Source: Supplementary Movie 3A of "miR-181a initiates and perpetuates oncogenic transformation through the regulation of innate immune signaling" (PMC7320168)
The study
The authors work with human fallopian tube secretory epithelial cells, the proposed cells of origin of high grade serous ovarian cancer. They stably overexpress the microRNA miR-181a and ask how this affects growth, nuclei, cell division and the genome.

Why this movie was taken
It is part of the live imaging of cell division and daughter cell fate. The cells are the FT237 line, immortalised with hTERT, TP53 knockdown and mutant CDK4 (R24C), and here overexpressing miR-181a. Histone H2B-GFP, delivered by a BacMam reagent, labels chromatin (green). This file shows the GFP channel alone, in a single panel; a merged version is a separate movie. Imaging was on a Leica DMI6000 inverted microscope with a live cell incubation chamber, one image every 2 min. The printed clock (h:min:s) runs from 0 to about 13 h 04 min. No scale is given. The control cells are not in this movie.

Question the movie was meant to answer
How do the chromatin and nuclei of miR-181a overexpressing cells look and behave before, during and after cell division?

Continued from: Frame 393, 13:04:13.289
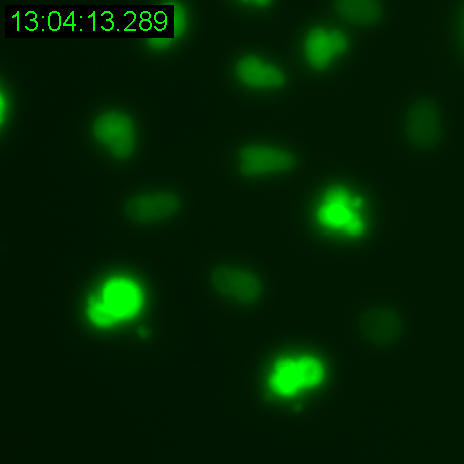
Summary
These fallopian tube cells pack H2B-GFP-labelled chromatin into a nucleus, condense it for mitosis, segregate it and rebuild two nuclei. Several nuclei were abnormal from the start: one budded or micronucleated, one two-lobed, and two apparently linked by a beaded thread that lost continuity at about 0:20. Three cells divided. The brightest compacted its nucleus by about 0:16, rounded up by about 0:44 in the companion phase-contrast view, and split at 1:20 to 1:24. The two-lobed cell was condensed by 1:36 and split by 2:14. The budded cell contracted its chromatin at 2:36 and split by 3:08, its bud touching the main mass from 2:40. The last two segregated without visible errors, and their daughters decondensed within roughly 40 minutes, then kept reshaping in interphase. The first division left bright, misshapen daughters, the upper with persistent outlying chromatin. A thin beaded chromatin bridge joined them, faint from about 2:36 and clear from about 3:24. It stretched with the nuclei until about 8:40, and by 9:42 only two free ends were visible. None of the followed daughters was seen to divide again by 13:04.

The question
The movie answers the question partly. Before division, nuclei can be lobed or budded (0:00), yet these cells still enter mitosis. During division, chromatin condenses and separates into two masses in all three cells, and none shows a clearly long delay. Afterwards, outcomes differ: one pair keeps outlying chromatin (2:42, 9:12, 13:04) and a bridge lasting at least seven hours after anaphase (3:46, 5:58, 8:06), whereas the other daughters form single nuclei that later become cleft or waisted (5:58, 9:12). Lasting nuclear abnormality is clear; its origin in missegregation is probable, and the bridge supports it. Saturation hides fine errors at anaphase, no envelope is labelled, three divisions give no rate, and without H2B-labelled controls nothing can be assigned to miR-181a. A separate scrambled-control movie shows one cell forming two compact, rounded to oval nuclei, but with a nuclear GFP that does not report chromatin threads.

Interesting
The earliest daughters tapered toward each other while a visible thread joined them, and the lower nucleus's spike shortened by about 40 percent between 8:50 and 9:12, before free ends appeared at 9:42. A chromatin bridge may deform nuclei for hours before failing. Confidence is high for the bridge but moderate for the time and cause of its loss, because a neighbouring nucleus hid the gap and the spike sharpened again by 9:48. Unsaturated confocal imaging with an envelope marker, plus laser cutting of the thread, would test whether recoil follows breakage.

The budded cell's extra chromatin condensed in step with its nucleus, touched it at 2:40 and was indistinct from the plate by 2:46. Mitosis may reincorporate such chromatin into a main nucleus. Confidence is moderate, since overlap could hide it. Three-dimensional imaging with photoconverted bud chromatin and labelled centromeres would trace its fate.

Interphase nuclei pinched and recovered, such as the budded cell's daughter between 5:58 and 6:40. This could reflect soft lamina under cytoskeletal load. Confidence is high for reversible shape change but low for the mechanism. Lamin measurements, actomyosin or microtubule inhibition and nuclear stiffness assays, with control cells, would test it.

